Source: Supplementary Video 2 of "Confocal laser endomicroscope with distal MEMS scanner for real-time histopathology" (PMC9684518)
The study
The authors build a thin fibre-coupled confocal endomicroscope with a tiny scanning mirror in its tip (2.4 mm diameter), pass it through the working channel of a standard colonoscope, and test it on the colon lining of patients during routine colonoscopy. Normal mucosa, polyps and inflamed colon are imaged.

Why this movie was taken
It is the tubular adenoma (a pre-malignant polyp) example, filmed in vivo in a patient's ascending colon with the tip placed in contact with the mucosa. The single greyscale channel is fluorescein, a contrast dye excited at 488 nm and either injected intravenously or sprayed on the surface (which was used here is not stated); brighter means more fluorescein signal. Each frame is one horizontal optical section, captured at 10 frames per second; no clock is printed. Frames were post-processed (scan-phase correction, noise filtering, contrast adjustment). The endoscope, gut peristalsis and breathing can all move the tissue relative to the tip. Scale bar 50 µm; field up to about 250 µm across.

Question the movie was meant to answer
What tissue structures and cells, if any, can be made out in a living tubular adenoma with this instrument, and how are they arranged?

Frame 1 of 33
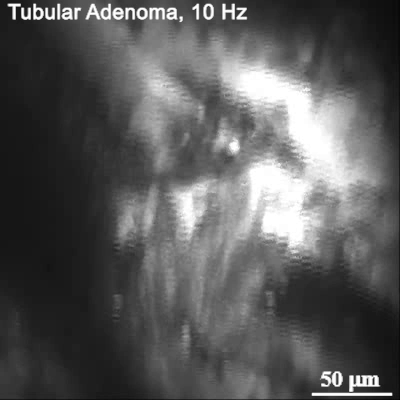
The tissue is the lining of a living human colon that has become a tubular adenoma. Normally, a single layer of columnar absorptive cells and mucus-filled goblet cells lines straight crypts, renewed by stem cells at the crypt base and surrounded by vascular lamina propria. In adenomas generally, often after APC loss leaves Wnt signalling switched on, cells keep dividing and mature poorly; crypts elongate and crowd, the epithelium becomes tall and pseudostratified, and goblet cells often decline. Fluorescein mainly outlines tissue through its uneven distribution, without specifically marking nuclei, so the test is whether this architecture can be read in a patient.

Here the round, evenly spaced crypt openings of normal mucosa are not evident. Instead, closely packed, roughly parallel strands several micrometres wide run away from a curved border with a dimmer cleft. They are probably elongated columnar epithelium cut lengthwise or obliquely, with the cleft perhaps a crypt lumen; their combined run, approaching 100 µm, is too long for one ordinary colonocyte, so stacked cells, crypt walls or stromal fibres remain possible. Intense patches beside the cleft hold abundant fluorescein, either pooled at the surface or in lamina propria. Dark flanks may simply lie outside the optical section, and one frame cannot establish dysplasia.

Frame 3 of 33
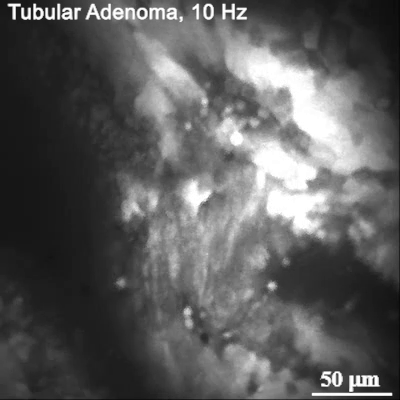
The adenoma has not remodelled in 0.2 s. The tissue has mostly steadied against the tip, and individual cell-sized bodies now resolve. In the cleft, rounded bodies about 5–8 µm across cluster around one strongly fluorescent body, and similar ones sit singly or paired at the edges of the strands. They were already there as blurred streaks, so they did not migrate in. Their size fits leukocytes or shed, rounded epithelial cells that have taken up fluorescein, though mucus droplets are possible and the dye cannot tell these apart.

This corrects my first estimate: motion had stretched the tissue lengthwise, and the strands now run nearer 50–60 µm. That is more compatible with tall, crowded columnar epithelium, as in adenomas generally, though crypt wall or stromal fibres remain possible. The cleft is also not an empty lumen, since it holds cells or debris. Faint granular texture in the flanks suggests dim tissue there, while the intense patches keep their position, consistent with a standing fluorescein pool.

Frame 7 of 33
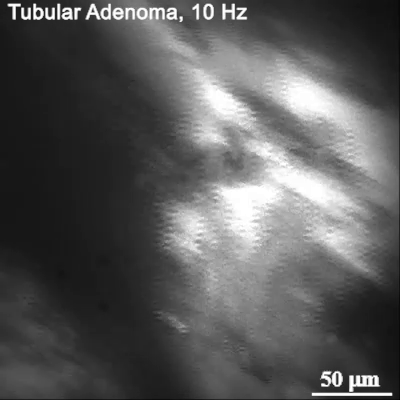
The adenoma holds nearly still for about 0.2 s, then the mucosa slides as one piece past the tip, covering roughly 30–40 µm over the last two frames, or about 0.2 mm/s. The intense patches, strand field and dark gaps all shift the same way and largely keep their arrangement, so cells are being carried rather than crawling or rearranging. Peristalsis, breathing or a slip of the endoscope could each drive this; the abrupt start perhaps suggests mucosa that gripped the tip and then slid free.

A rounded body at the strand edge is carried along with the tissue, smeared into a short streak, so it is probably embedded or held in mucus rather than floating free. The intense patches also travel with the mucosa, which weakens my idea of a standing pool and favours fluorescein held in tissue or adherent mucus. Strands and clustered bodies can no longer be resolved because of motion blur, perhaps with a depth change, so their loss is not a cellular event.

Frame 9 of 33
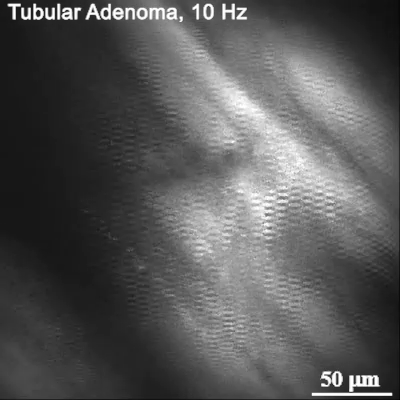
The adenoma's mucosa moves in jerks. It pauses against the tip for about 0.1 s, then is dragged away again, faster and now back the way it came. During the pause the strands, the cell-sized bodies in the cleft and the bright rounded body at the strand edge all reappear in the same arrangement, confirming that their loss was blur and that the slide left the tissue intact at this scale. The dim flank also resolves into packed, rounded, cell-sized lumps, so at least part of it is tissue, perhaps epithelium cut across or surface cells and mucus.

In the renewed slide, a dotted trail at least 50 µm long, probably the same rounded body, suggests 0.5 mm/s or more, far beyond cell crawling. The trail lies entirely on the side the tissue had been coming from, and the dark gap beside the strands has shifted that way too, so the pull has reversed. Such stop-and-go, back-and-forth motion fits friction between mucosa and tip, with peristalsis, breathing or the endoscopist supplying the pull. The intense patches dim because their signal is smeared, perhaps with some depth change, so this is not evidence of dye loss; the brick-like texture comes from scanning during motion and is not a cell mosaic.

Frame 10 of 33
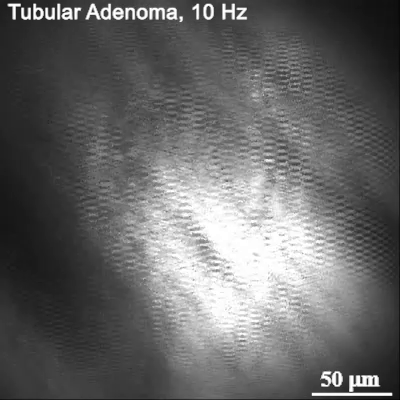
The adenoma is still being dragged past the tip, and within 0.1 s a strongly fluorescein-laden region, roughly 100 µm across, lies where the dimmer strands and gaps had been. Dye leaking from vessels or crossing epithelium would be unlikely to fill that much tissue so quickly while the surrounding arrangement also changes, so the slide, perhaps with a shift in depth, has probably brought already loaded tissue or surface fluid into the section. It could be the earlier intense patches returning or a new part of the polyp; no landmark can be followed across the jump to decide.

An oblique dark slit about 40 µm long borders the brightest core. It may be a narrow crypt lumen or a strip of dye-poor epithelium beside bright lamina propria, but a gap in pooled dye would look similar. The core is saturated and the motion still blurs fine detail, so cells cannot be resolved and dye amounts cannot be compared.

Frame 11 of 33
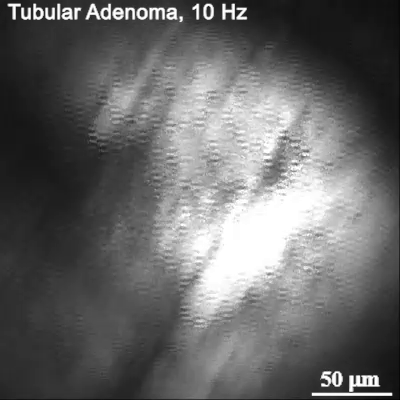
The adenoma is still sliding, but the direction of drag has probably changed. Within 0.1 s the streaks in the tissue have swung to the opposite diagonal, and cells cannot reorient that fast. A changing pull from peristalsis, breathing or the endoscope, or mucosa recoiling against the tip, could do it.

A fluorescein-rich core is again in the section, now sharper and elongated, roughly 100 µm long and 30 µm wide. It need not be the same loaded tissue as 0.1 s ago: the mucosa probably travelled at least 50 µm in between, and the previous core may now be the dimmer, broader fluorescein-bearing area above it. Several loaded zones would then lie close together along this stretch of the polyp. The core's form fits dye held in lamina propria between crypts, or pooled in a surface groove or crypt mouth. A tapering dark gap about 10 µm wide lies beside it, possibly dye-poor epithelium or a narrow lumen, though it cannot be matched to the earlier slit.

The slit's oblique course in my last note may have been set partly by motion, so neither its length nor its angle should be read as crypt architecture. Individual cells remain unresolved.

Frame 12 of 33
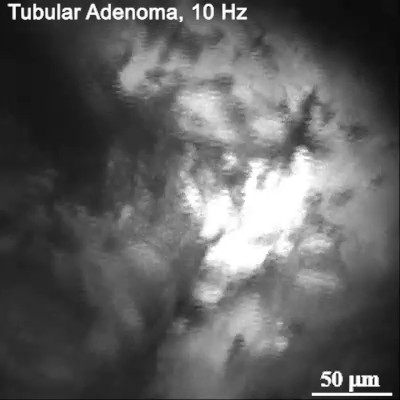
The adenoma's mucosa has slowed against the tip, and cell-scale structure returns without any sign that cells have rearranged. The bright patch at the tissue margin, the lower end of the fluorescein-rich core and probably the tapering dark gap all shifted together by about 30 µm, roughly 0.3 mm/s, along the diagonal of the earlier streaks. This supports passive sliding of one connected piece.

The core now resolves into lobes and blunt projections about 10 µm wide, separated by dye-poor notches. Fluorescein may be filling furrows or a crypt mouth between epithelial cells, or loading lamina propria that interdigitates with dimmer epithelium; adherent mucus or shed, leaky cells could also make this outline. Separate bodies, about 8–20 µm across, surround it and may be single cells, clumps or mucus. The smooth, elongated core in my last note was therefore partly motion smear. No round crypt opening or ordered columnar row is clear, and nuclei cannot be identified.

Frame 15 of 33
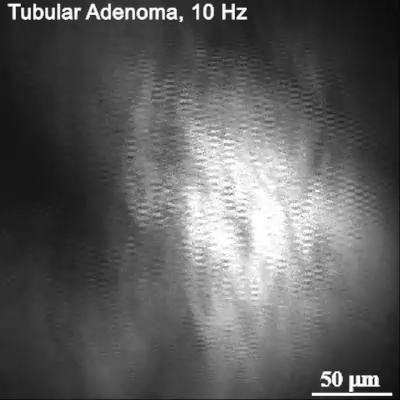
The adenoma's mucosa gripped the tip for about 0.1 s, began to slip, and was then dragged about 50 µm in 0.1 s (roughly 0.5 mm/s), fast enough to smear its cellular detail. The drag is opposite in its main direction to the slide before the hold, so the mucosa is now being pulled back. Friction at the tip plus a to-and-fro pull from peristalsis, breathing or the endoscopist would fit this.

While it held, the lobed core and neighbouring bodies kept their places and sharpened. Smooth elongated bodies, some about 30 µm long and 8 µm wide, appeared beside the core and in the dim flank, so my 8–20 µm range was too narrow. Their proportions suit columnar epithelial cells lying side-on, though mucus strands or stromal fibres would look alike. Dim, cell-sized bodies also sit against the core, perhaps cells excluding fluorescein while dye fills the spaces around them. No round crypt mouth appears.

The fluorescein-rich region is now drawn into streaks, with scan-made bricks that are not cells; its softer, dimmer edges reflect motion, perhaps with a depth change, rather than dye clearance.

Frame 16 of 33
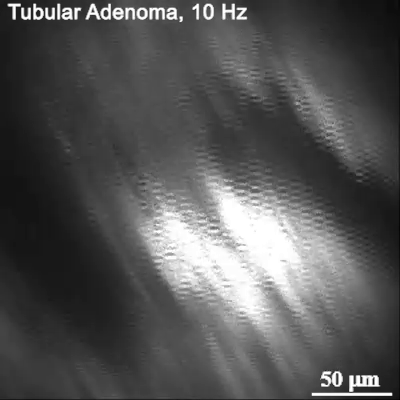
The adenoma is still being dragged, and the pull has turned: within 0.1 s the streaks swing by roughly 30° from near-vertical to diagonal. Cells and fibres could not realign that quickly, so the pull from peristalsis, breathing or the endoscope has probably changed.

Judged against the tissue resolved during the last hold, the mucosa probably travelled about 70 µm in this 0.1 s (roughly 0.7 mm/s), so the bright core now in the section is unlikely to be the lobed one that was held. Its two lobes, with a dye-poor strip about 10 µm wide between them, instead resemble the loaded region with an oblique slit that passed the tip 0.6 s earlier. The mucosa is therefore probably retracing its path over tissue or adherent mucus that kept its fluorescein.

Beyond the core, a dark band roughly 35–40 µm wide separates it from another fluorescein-bearing strip. Smear lengthens features along the drag, so the widths across it are more trustworthy. This alternation could be dye-poor crypt epithelium between bright lamina propria, as expected if fluorescein were given intravenously, but a surface furrow dropping out of focus would look the same. The band probably slid or tilted into view. No cells or nuclei resolve, so crypt arrangement remains unproven.

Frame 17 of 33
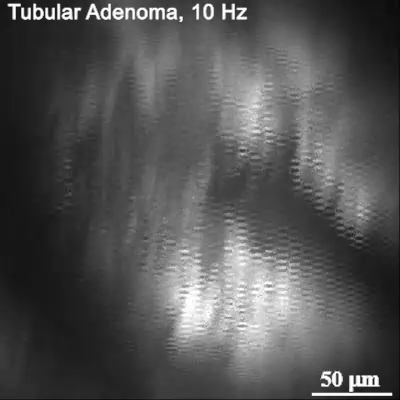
The adenoma's mucosa is still being carried past the tip as one connected piece, and the pull has swung back toward near-vertical. The two-lobed fluorescein-rich core, the dark band and the fluorescein-bearing strip beyond it all moved about 30–40 µm in the same direction in 0.1 s, roughly 0.3–0.4 mm/s. The band therefore probably belongs to the tissue rather than being a passing loss of focus. Its far border keeps an oblique course although the smear has turned, so that slant is not just drag.

A dye-poor band between two bright zones would suit crypt epithelium flanked by lamina propria if the dye was intravenous, but a furrow between folds with dye on its shoulders fits equally well. The core is less saturated, with a dye-poor strip still between its lobes; altered smear or depth explains this more readily than fluorescein leaving. Fine lines in the dim flank follow the drag, so they cannot be taken as columnar cells. No cells or nuclei resolve.

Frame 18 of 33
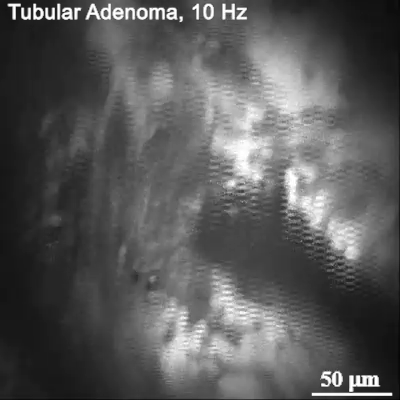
The adenoma's mucosa is still sliding as one piece but has slowed enough for cell-scale detail to return, and it has probably brought the opening field back. The strand field, the bright lobed tissue above, the dark gap beside the strands and a dark speck with small bright bodies at the strands' lower edge closely resemble their arrangement during the first half second, carried about 50 µm. The core, the dark band and the bright strip moved roughly 20–30 µm together in this 0.1 s, about 0.2–0.3 mm/s. More than a second of dragging away and back thus left the tissue's arrangement and its fluorescein-rich zones recognisable.

The strip's margin now resolves into a broken chain of fluorescein-loaded bodies. One is a hooked line about 7 µm wide partly enclosing a dim area, and another is a rounded body 8–9 µm across. They may be leaky or shed epithelial cells, dye between cells, or mucus on a rim. The band itself shows no cell outlines and ends bluntly against the strands, as the dark gap there did at the start. A border this sharp and this persistent leans toward a furrow or crypt lumen, though unstained epithelium could look equally blank.

In the dim flank, elongated outlines with curved edges persist as smear lessens, so my last note was too dismissive: some are probably real cells or fibres. Nuclei remain unresolved.

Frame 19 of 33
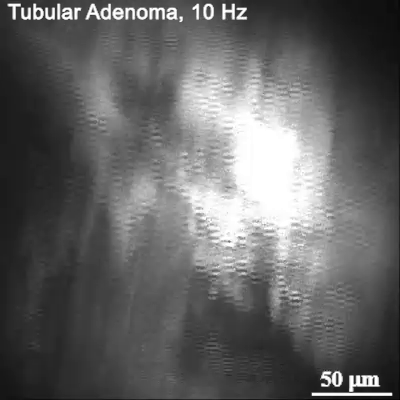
The adenoma's mucosa lurches again, carried about 55–70 µm in 0.1 s (roughly 0.6–0.7 mm/s), more than twice the last interval's speed. The strand field, the ragged lobed tissue above the dark band, the bright strip and the blunt-ended band all appear to shift together, so the tissue still moves as one connected sheet, far too fast for cell migration. The two-lobed core below the band has been carried almost out of the field.

The saturated patch, about 35 µm wide, fits the hazy region that lay above the lobed tissue and strip. It was probably already loaded with fluorescein and brightened as it slid to where the probe collects light better, perhaps with a depth change, rather than through a sudden leak.

The lobed tissue and strip now seem to merge into this patch, with a short notch between them above the band. My picture of separate bright zones therefore looks too simple: dye may fill a branching surface groove or continuous lamina propria indented by dye-poor epithelium. The strip's bodies and the flank's outlines are lost to motion blur.

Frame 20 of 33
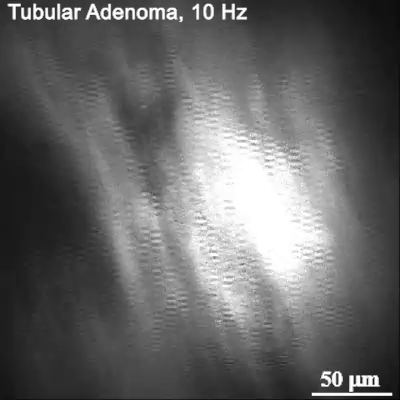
The adenoma's mucosa is still being dragged, but the pull has turned again: in 0.1 s the streaks swing about 20–30° from near-vertical to diagonal, much too fast for cells or fibres to realign. Peristalsis, breathing or endoscope movement could each redirect it.

The saturated patch has moved on by about 25–30 µm (roughly 0.3 mm/s), slower than the last lurch, and is drawn out to some 80 µm along the drag. It stays saturated at its new position, which supports tissue or adherent mucus already loaded with fluorescein over a sudden leak. The patch still joins the dimmer fluorescein-bearing area beside it, with a short dye-poor notch between them, so a branching groove or continuous lamina propria both remain possible.

The blunt-ended dark band has largely slid out or been smeared away. Long, thin streaks in the strand field follow the drag, so they cannot be counted as columnar cells. No cells, nuclei or crypt mouths resolve.

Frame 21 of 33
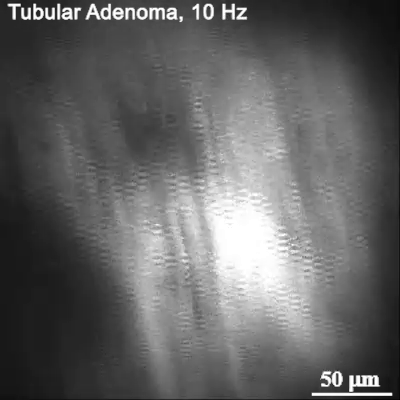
The adenoma's mucosa is still being dragged, and the pull has turned back toward near-vertical: the streaks now lie about 10° off vertical rather than 20–30°. The saturated fluorescein patch has shifted about 25 µm (roughly 0.25 mm/s) and shortened to some 60 µm, probably because it is less smeared or lies at a slightly different depth, so this is not evidence of dye loss.

A blunt-ended, dye-poor gap about 40 µm across is now clearer between fluorescein-bearing areas. It was already faintly present as the short notch beside the patch. It is unlikely to be the earlier dark band, which lay some 150 µm away on the far side of the loaded tissue and was being carried out of the section. The adenoma therefore probably has more than one such opening. This one could be a furrow, a crypt lumen or poorly stained epithelium. A dimmer fluorescein-bearing zone continues beyond the patch, fitting a dye-filled groove or continuous lamina propria, though smear may lengthen it. The narrow strands below the gap follow the drag, so they are not reliable columnar cells.

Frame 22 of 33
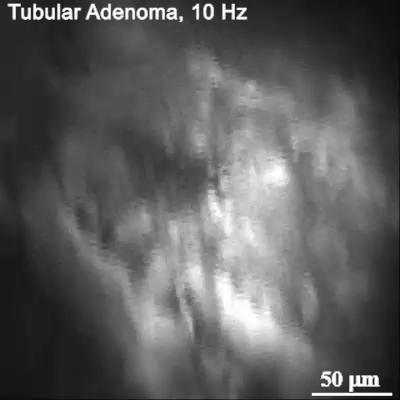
The adenoma's mucosa has slowed against the tip enough for cell-scale detail to return. The dye-poor gap and the brightest fluorescein-loaded region both moved on in the same general direction by roughly 25–45 µm in 0.1 s, so the gap probably belongs to the tissue.

The saturated patch now resolves into an irregular wedge about 50 µm long, with separate bodies 7–12 µm across or up to 20 µm long nearby. Its compact, uniform form was therefore partly smear. The bodies could be leaky or shed epithelial cells, mucus, or dye held between cells.

Beneath the gap, some strands 5–8 µm wide persist with dim spaces between them, so my last note was too dismissive: a few are probably columnar cells or fibres. A fluorescein-bearing rim about 65 µm long crosses the drag obliquely along the tissue's dim flank, so motion did not draw it. It could be a fold edge, a crypt wall or a strip of lamina propria. No round crypt mouth or nuclei resolve.

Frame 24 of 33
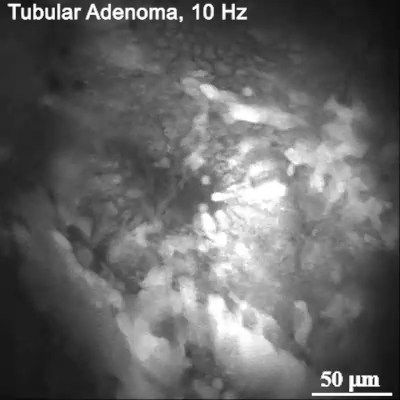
The adenoma's mucosa has almost stopped against the tip, shifting about 10 µm and then only 3–5 µm per 0.1 s, so its cellular arrangement can be read. Around the dye-poor gap, slender bodies fan outward: a saturated rod or bundle about 45 µm long on one side, shorter rounded-ended bodies below, and fainter lines opposite. This fits tall columnar epithelial cells pointing toward a crypt lumen, the best crypt evidence so far, though the ring is incomplete and a furrow remains possible.

A faint mosaic of units about 5–8 µm across lies beyond a bright bar on the side of the gap away from the wedge, and is probably epithelium cut across. It persists without drag streaks, unlike the earlier scan-made bricks. Dim bodies about 10–18 µm across sit within the bright wedge and its neighbour, perhaps mucus-filled goblet cells or other cells excluding fluorescein.

Most strands beneath the gap have resolved into lumps, so I credited too many as columnar cells. Nuclei, and therefore pseudostratification, remain unresolved.

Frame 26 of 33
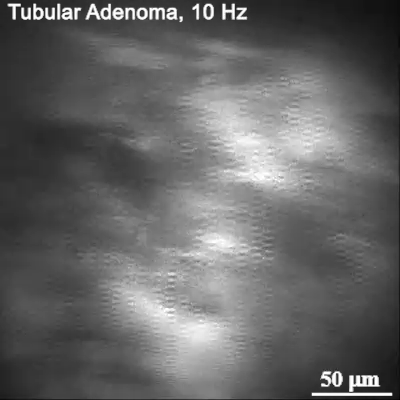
The adenoma's mucosa slips again after its near-stop, and the pull turns sideways. The drag first smears the tissue along a diagonal, then within 0.1 s almost across it, unlike the mostly near-vertical pull before the pause. Cells cannot realign that fast, so release of grip at the tip, with peristalsis, breathing or the endoscope pulling, remains the likeliest cause.

The tissue's average shift is only about 10 µm in the first 0.1 s, then probably about 70 µm in the next (roughly 0.7 mm/s), enough to carry the gap and its fan of slender bodies toward the field edge and bring new tissue in. A dim patch nevertheless stays where the gap had seemed to go, moving only about 10 µm while the tissue runs past it. It cannot be the possible crypt carried intact; material on the tip or poor contact there could darken that spot. The fan and the cell mosaic are blurred or gone, so neither can be retested.

Two bright bands still slant across the present drag, suggesting real tissue borders or dye-filled grooves, though blur within the scan could distort them. The saturated wedge's fading fits smear, a depth change or its move toward the dimmer field edge, not dye loss, and the brick texture is again from scanning.

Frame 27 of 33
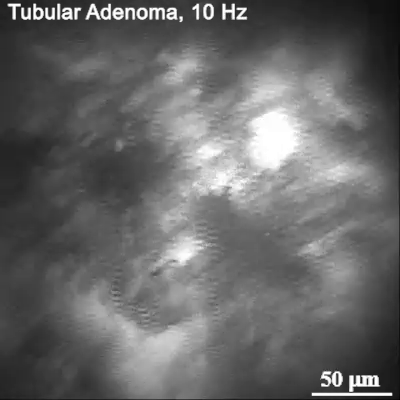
The adenoma's mucosa is still sliding as a connected piece, and the pull has turned again: within 0.1 s the smear swings from almost sideways to the opposite diagonal. Several fluorescein-bearing patches and the dye-poor areas between them shift together by about 20–28 µm (roughly 0.2–0.3 mm/s), so passive drag still explains the change better than cell movement.

The lower slanting band, only a straight stripe in my last note, now appears as one arm of a concave border. It cups a dimmer pocket about 50–55 µm wide that was already partly visible. This could be lamina propria wrapping an obliquely cut crypt, but dye lining a furrow would look similar; no columnar row lines the pocket to decide.

A saturated patch about 28 by 36 µm lies where the shift would carry a formerly hazy bright area. Less smear or a depth change probably concentrated its signal, so sudden leakage is unnecessary. Individual cells and nuclei remain unresolved.

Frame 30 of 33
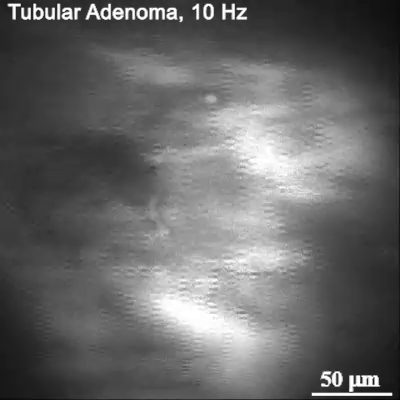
The adenoma's mucosa gripped the tip for about 0.1 s, then slipped sideways, back the way it had just come. During the hold a second dye-poor opening resolved as a smooth slot, roughly 85 by 30 µm, with slender and rounded fluorescein-bearing bodies crowding much of its edge, many pointing toward it. It is not the gap seen at 2.3 s. The same dim oval and curved body that lay in and beside the bright wedge then are recognisable here beside the concave border, shifted about 105 µm, which puts the earlier gap at the field edge and the slot some 150 µm from it. The slot's even, featureless interior and radial edge make it the stronger case for a crypt lumen cut obliquely; in tubular adenomas generally, crypt openings are often elongated. A furrow remains possible, and nuclei are still unresolved.

The concave border is therefore, at least in part, the earlier wedge, dimmer near the field edge. It shows blunt projections and dark ovals about 8–10 µm across, perhaps goblet cells or spaces between cells. The pocket it cups holds lumpy, cell-sized bodies, so it is not an empty lumen as the blurred view allowed.

The tissue then moved slowly before several patches and one border arm shifted about 30–50 µm sideways in 0.1 s (roughly 0.3–0.5 mm/s). The loss of cell detail and of the saturated patch fits passive drag toward the field edge rather than cell loss or dye clearance.

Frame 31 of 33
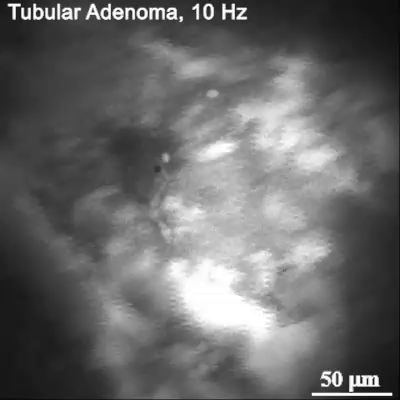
The adenoma's mucosa has slowed again after its sideways slip, so cell-scale texture is returning. Its fluorescein-bearing patches moved on by roughly 10–25 µm in 0.1 s, while the remaining smear turned oblique. The slip has carried the smooth slot out toward the field edge and brought back the scene held at 2.3 s, with its gap, bright wedge and oblique rim.

A rounded body about 6–8 µm across shifted only about 3 µm, and a thin beaded chain beside the dye-poor gap hardly moved. Both were already recognisable while the surrounding tissue was smeared. They are therefore probably shed cells or mucus stuck to the tip or caught between tip and tissue, rather than cells in the crypt wall. A dim patch in the same place has also stayed within about 30 µm since 2.4 s while the tissue travelled far more, so part of the gap's darkness may belong to the tip. Both points weaken the gap as crypt evidence, though not the slot.

The saturated area, about 65 by 30 µm with a scalloped upper edge, is probably the wedge seen at 2.3 s, not the compact patch that slid away; its return to the well-lit part of the field explains the brightening without fresh leakage. The slanted bright bodies beside the gap, one about 25 by 10 µm, run parallel to the smear, so they are not reliable columnar cells. Nuclei remain unresolved.

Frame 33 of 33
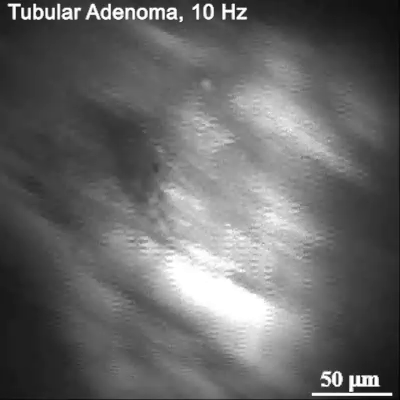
The adenoma's mucosa gripped the tip for one last 0.1 s, then was pulled along the opposite diagonal, too abruptly for cells to realign. While it held, the scalloped patch proved a fluorescein-loaded area with blunt lobes, enclosing a dim oval about 7 by 9 µm, perhaps a goblet cell or other cell excluding dye. Beside it lay a curved body about 25 by 12 µm, possibly a columnar cell or mucus. The same oval and curved body, in the same relation, appeared in the holds at 2.3 and 2.7 s, so both are lasting parts of the tissue and not products of smear.

A bright body beside the gap kept a rod shape, roughly 20 by 9 µm, once smear eased, so my last note dismissed it too readily; it lies where the thicker end of the saturated rod at 2.3 s should be. In the new drag, the small rounded body stayed round and shifted only about 6 µm, and a dark speck by the gap barely moved, supporting material stuck to the tip.

The living adenoma thus shows crowded cell-sized bodies, fluorescein-rich zones and at least one possible oblique crypt lumen; nuclei and a complete columnar ring never resolve, so dysplasia cannot be judged.

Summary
A tubular adenoma is a growth of colon epithelium whose cells, in adenomas generally, keep dividing and mature poorly, so crypts elongate and crowd around a vascular lamina propria. Over 3.2 s this one showed no visible cell migration, division or secretion. Its mucosa alternately gripped the tip and slid as a connected piece, at roughly 0.2–0.8 mm/s, and it went back and forth: away from the opening field from about 0.8 s, probably back to it by 1.7 s, on to a new field by 2.3 s, then about 100 µm sideways and back between 2.4 and 3.1 s. Friction plus peristalsis, breathing or endoscope movement probably drove this.

Architecture appeared mainly during holds. Parallel strands and rounded bodies bordered a cleft at 0–0.4 s. From about 1.1 s, fluorescein-rich tissue or fluid resolved into lobes, and at 1.7 s a blank dark band lay beside a chain of bright bodies. The hold near 2.3 s showed slender bodies fanning around a dye-poor gap, with a cell-sized mosaic nearby. At 2.7 s a second opening, a smooth slot about 150 µm from that gap, came into view. By 3.1 s the 2.3 s scene had returned with the same small landmarks, and at 3.2 s renewed drag smeared it. Sudden changes in fluorescein signal fit movement, depth change or position in the field better than leakage or clearance.

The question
Partly. Individual cell-sized bodies can be made out in the living adenoma, and some are probably columnar epithelial cells. Frame 28 shows the best candidate for an obliquely cut crypt lumen: a smooth slot about 85 by 30 µm, edged by bodies pointing toward it. Frame 24 shows slender bodies fanning around another gap, beside a faint mosaic that is probably epithelium cut across; a dim spot and debris at the tip make that gap less certain. Frame 1 shows parallel strands, though stretched by motion; frame 18 shows a possible lumen or furrow. Frames 11 and 33 are too smeared for cells. Regular round crypt openings, a complete columnar ring and nuclei never resolve, so crypt spacing, pseudostratification and dysplasia cannot be judged. In the same study's normal sigmoid movie, crypts are round, dye-poor discs roughly 100 µm across with a bright lumen, set in fluorescein-bearing lamina propria. No such pattern appears here, but one patient and site each, and unsteady contact, cannot prove a difference. That dark-epithelium, bright-lumen pattern is also a reason for caution in reading dark slots as lumens.

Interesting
Neighbouring slender cells may take up fluorescein very unequally: near the gap in frame 24, a saturated rod lies beside dimmer ones. Some cells might be leaky or dying, or dye may fill spaces between cells or coat mucus. Confidence is low. A time series after known intravenous dosing, with a cell-death or permeability marker on matched biopsies, would help.

Dim ovals about 7–18 µm across sit within fluorescein-rich areas. One of them, beside the same curved body, is found again at 2.3, 2.7 and 3.1 s, so it is real tissue structure. They may be goblet cells, meaning some differentiation persists, or gaps or other cells excluding dye. Confidence is moderate that they are cells and low that they are goblet cells. MUC2 and Alcian blue staining of the imaged site would test this.

Rounded bodies about 5–9 µm across lie in the early cleft, and one near the end barely moves while the mucosa slides. The latter is probably stuck to the tip, with moderate confidence; identities are unknown. They could be shed cells, leukocytes or mucus. Wiping the tip and re-imaging, then EpCAM and CD45 staining of recovered material, would separate these.

